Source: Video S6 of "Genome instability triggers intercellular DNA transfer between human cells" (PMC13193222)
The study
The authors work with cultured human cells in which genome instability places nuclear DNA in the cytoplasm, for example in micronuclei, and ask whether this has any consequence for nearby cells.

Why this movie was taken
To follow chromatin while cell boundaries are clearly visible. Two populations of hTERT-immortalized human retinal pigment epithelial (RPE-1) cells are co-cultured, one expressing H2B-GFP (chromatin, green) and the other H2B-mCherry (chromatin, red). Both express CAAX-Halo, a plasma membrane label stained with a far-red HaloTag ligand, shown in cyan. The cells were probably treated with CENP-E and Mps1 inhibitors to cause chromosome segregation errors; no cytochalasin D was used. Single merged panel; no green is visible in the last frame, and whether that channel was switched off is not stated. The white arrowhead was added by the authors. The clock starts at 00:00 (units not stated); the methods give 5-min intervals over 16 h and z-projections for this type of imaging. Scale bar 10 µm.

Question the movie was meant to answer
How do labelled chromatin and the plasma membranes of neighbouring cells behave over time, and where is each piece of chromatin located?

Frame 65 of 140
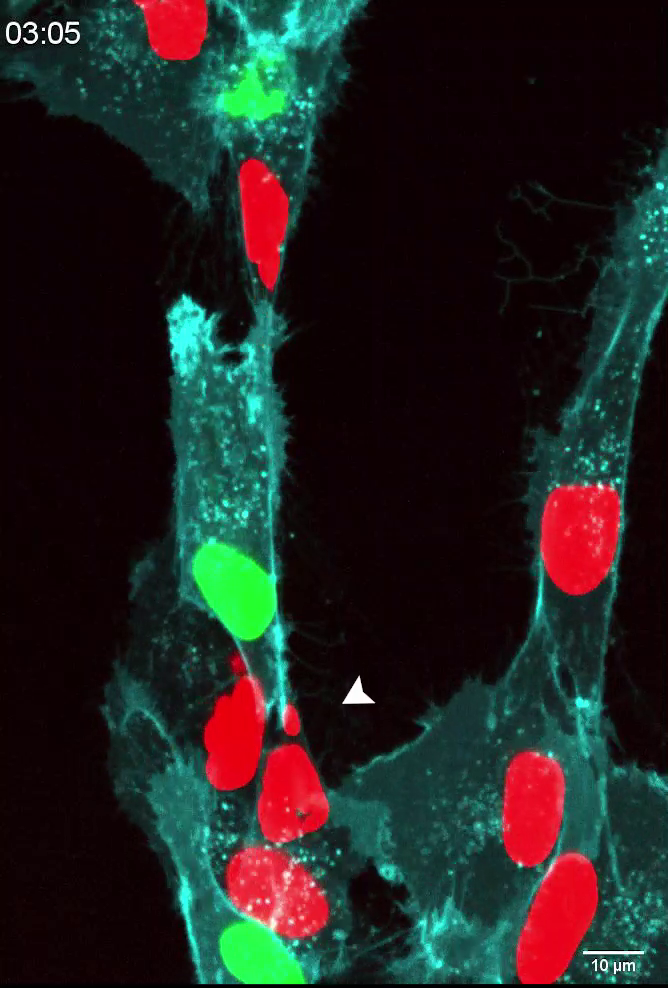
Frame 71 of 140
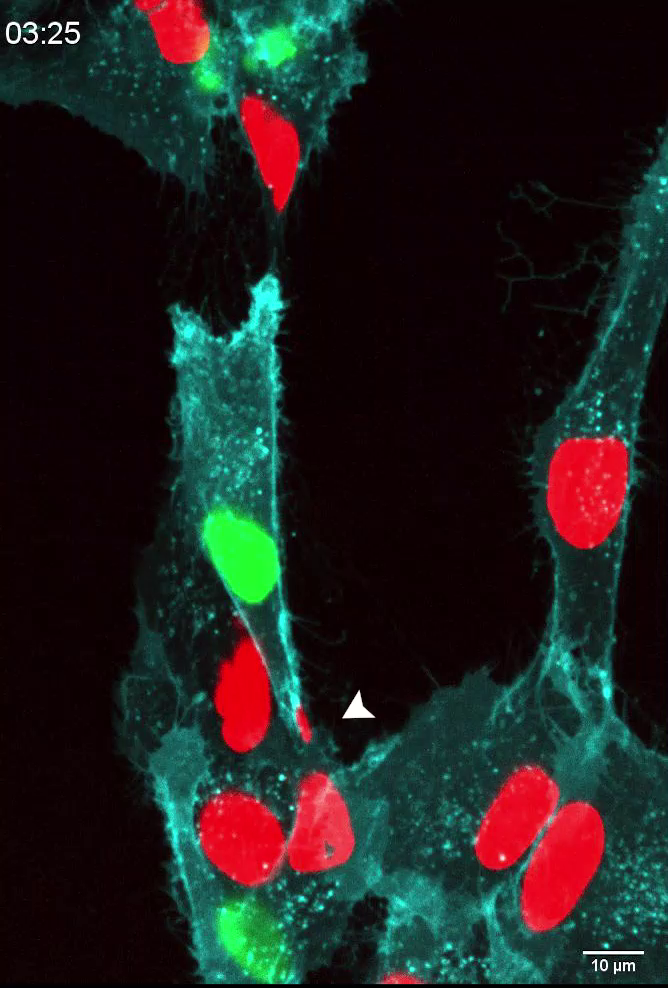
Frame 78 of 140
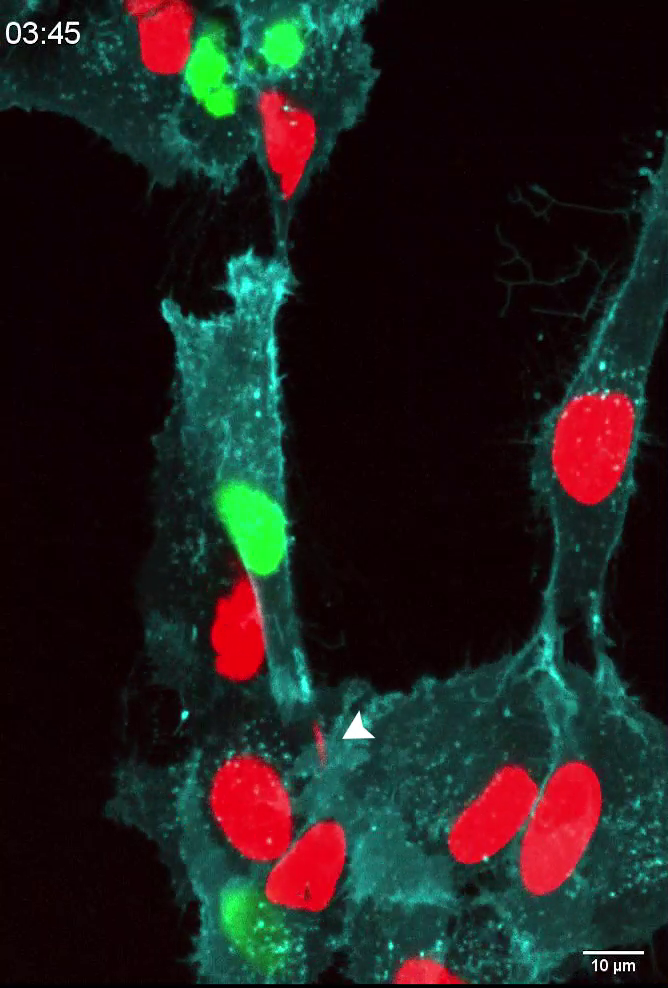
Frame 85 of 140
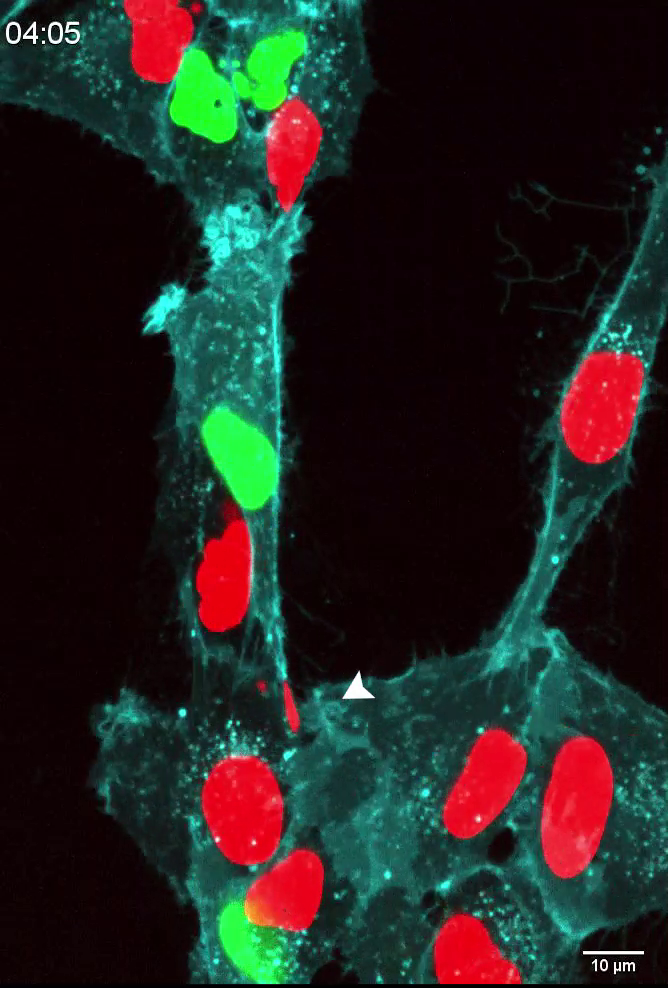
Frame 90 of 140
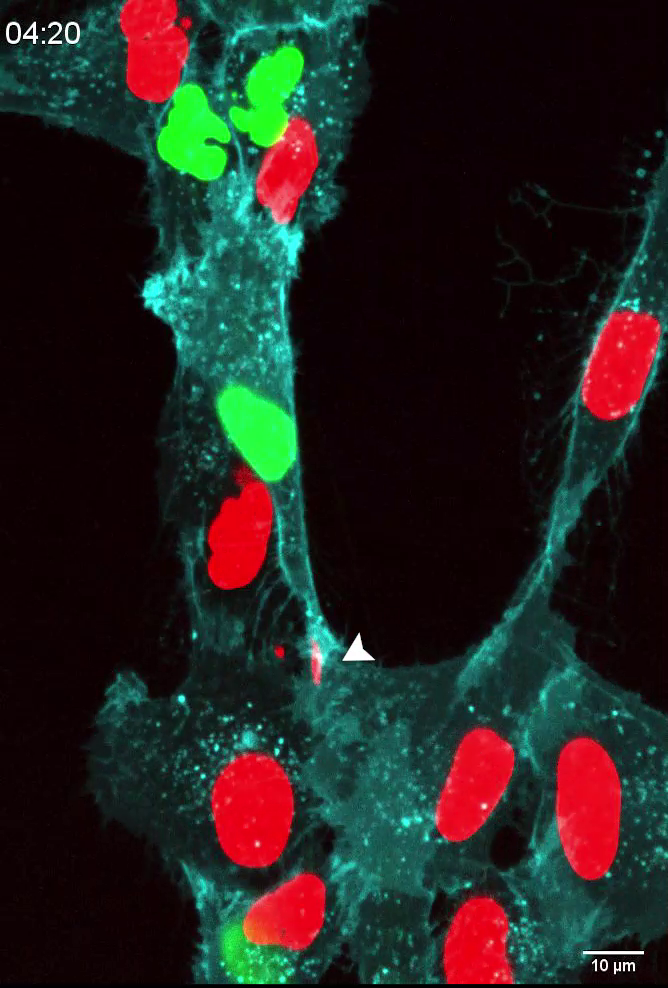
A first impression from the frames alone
Chromatin appears to be captured by the rear of a migrating cell, not its ruffling front. Seen: the body separates from its nucleus (03:05-03:25), is drawn into a rod about 8 µm long at the GFP cell's tail tip (03:35), loses the tail at 03:45, regains it by 04:00, then travels with it as it shortens. The GFP cell's front ruffles at the opposite end and never touches the body. Known: engulfment is usually carried out by actin-rich protrusions, while a rear mainly contracts and sheds membrane. Inference: a contracting, adherent rear may pinch off a neighbour's thin process together with its micronucleus, a rear-end form of trogocytosis that turns migration into DNA transfer. The cut itself is not seen.

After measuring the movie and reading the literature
Chromatin carried off beside a neighbour's tail
In one filmed event, a small piece of a recently divided cell's chromatin was stretched into a rod at the end of a membrane strand beside a migrating neighbour's tail and then apparently went off with that neighbour, but whose strand it was, and how the piece was taken, were not tested.

What could not be tested comes first. Both cells carry the same membrane colour in a projection, so the owner of the strand, the cut, the pulling force and entry into the recipient are all untested. This is one event, and the one other membrane-labelled movie opened does not repeat it.

Seen: a chromatin body parts from the lower daughter's nucleus at 03:05 and stretches from 5.5 to about 8.5 µm at the end of a bright strand beside the GFP cell's tapering rear. It stays almost still for 50 minutes while the GFP nucleus moves 16 µm away, then moves 36 µm towards that nucleus as the strand shortens. A red spot finally travels with the GFP cell. The track is at background in several frames, so identity from rod to final spot is inferred.

The tail's 'loss' at 03:45 is a dim gap of 3-5 µm. The rod's signal halves and recovers at the same time, which suggests a focus change, although overall sharpness fell only a little.

Whose strand? The donor pair had just divided, and the body appears at the division site under a midbody-like band. Two parallel strands flank the GFP cell in 6 of 6 unique frames from 46 to 55, the outer one bearing a swelling just above the body. In frames 60-76, where the claim lies, they are resolved in 0 of 11. A thin strand still reaches from the sister to the GFP cell's upper corner, but I could not trace it to the body. A donor process or division bridge is thus my best reading, at 45%, ahead of the authors' nanotube at 25% and rear-end trogocytosis at 20%. The sister does not pull the body back; she moves towards it.

The GFP front does not touch the body in the stated frames, but its advancing edge lay beside it at 01:25-02:05. In Video S7 the fragment arrives at the recipient's ruffling or blebbing edge, against rear capture as a rule. Three other movies lack membrane label.

The paper reports the transfer as nanotube-mediated between cells that migrate apart and leaves the driving force open. Its Fig S1C shows the S7 event instead. DNA transfer with trogocytosis is proposed for T cells and renal cancer cells. What remains new is the geometry of a single event, and a question worth testing: can division-bridge material pass to a third cell that comes between the daughters?

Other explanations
1. Rear-end trogocytosis (first reader), about 20%. For: body and strand shorten towards the GFP cell (36 µm against 10.5 µm for its nucleus, f83-111) and co-move later (r = 0.91). Against: no wrapping or cut seen; body left behind for 50 min first; strand ownership unknown; in the only other membrane movie (1 of 1) delivery is at a ruffling edge. Not tested: contraction.
2. Membrane-continuous nanotube from donor to GFP cell (authors), about 25%. For: the paper's text; S7 shows a fragment in a thread. Against: here the body is static, then moves with strand shortening; open continuity is not shown. Not tested: lumen.
3. Body stuck to the outside of the GFP cell, or a dim final spot that is not the same body, about 10%. For: near-background frames f126-128. Against: the red spot stays with the GFP cell f131-140.
4. Display or repeated-frame artefact: cannot explain the trajectory; focus change may explain part of the gap at 03:45-03:55.

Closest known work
PMC13193222 (opened; the source): same event and general outcome, reported as nanotube transfer between cells that migrate apart. Not covered in the passages read: position at the recipient's trailing side, and origin at the donor's division site.
PMC12121793 (opened): nearest other paper. H2B-GFP and EdU-labelled DNA pass from T cells to renal cancer cells by contact, with CD45+ bodies containing DNA; trogocytosis is proposed. Differs: immune donor, and no cell rear or migration in the passages read.
Abstracts only: PMC5823655, tension-driven abscission in fibroblasts; PMC7994562, midbody remnants engulfed by non-sister cells; PMC9536838, neighbours cannibalise germ-cell lobes with mitochondria.
Left as new: only the geometry of this one event. Searches on trailing-edge uptake returned rear-retraction and migrasome papers; the search was limited.

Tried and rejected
A simple red threshold lost the body after f90; the first residual tracker locked onto a separate red dot near x=278 and onto wrong green nuclei and was replaced by a constrained one, still ambiguous at faint frames. The kymograph was confounded by nuclei and arrowhead. Perpendicular peaks failed to separate strands after f60 (0 of 11 frames). The sister as driver of the return was rejected: her nucleus moves towards the body (y=133 at f76 to 170 at f90) while the body moves up.

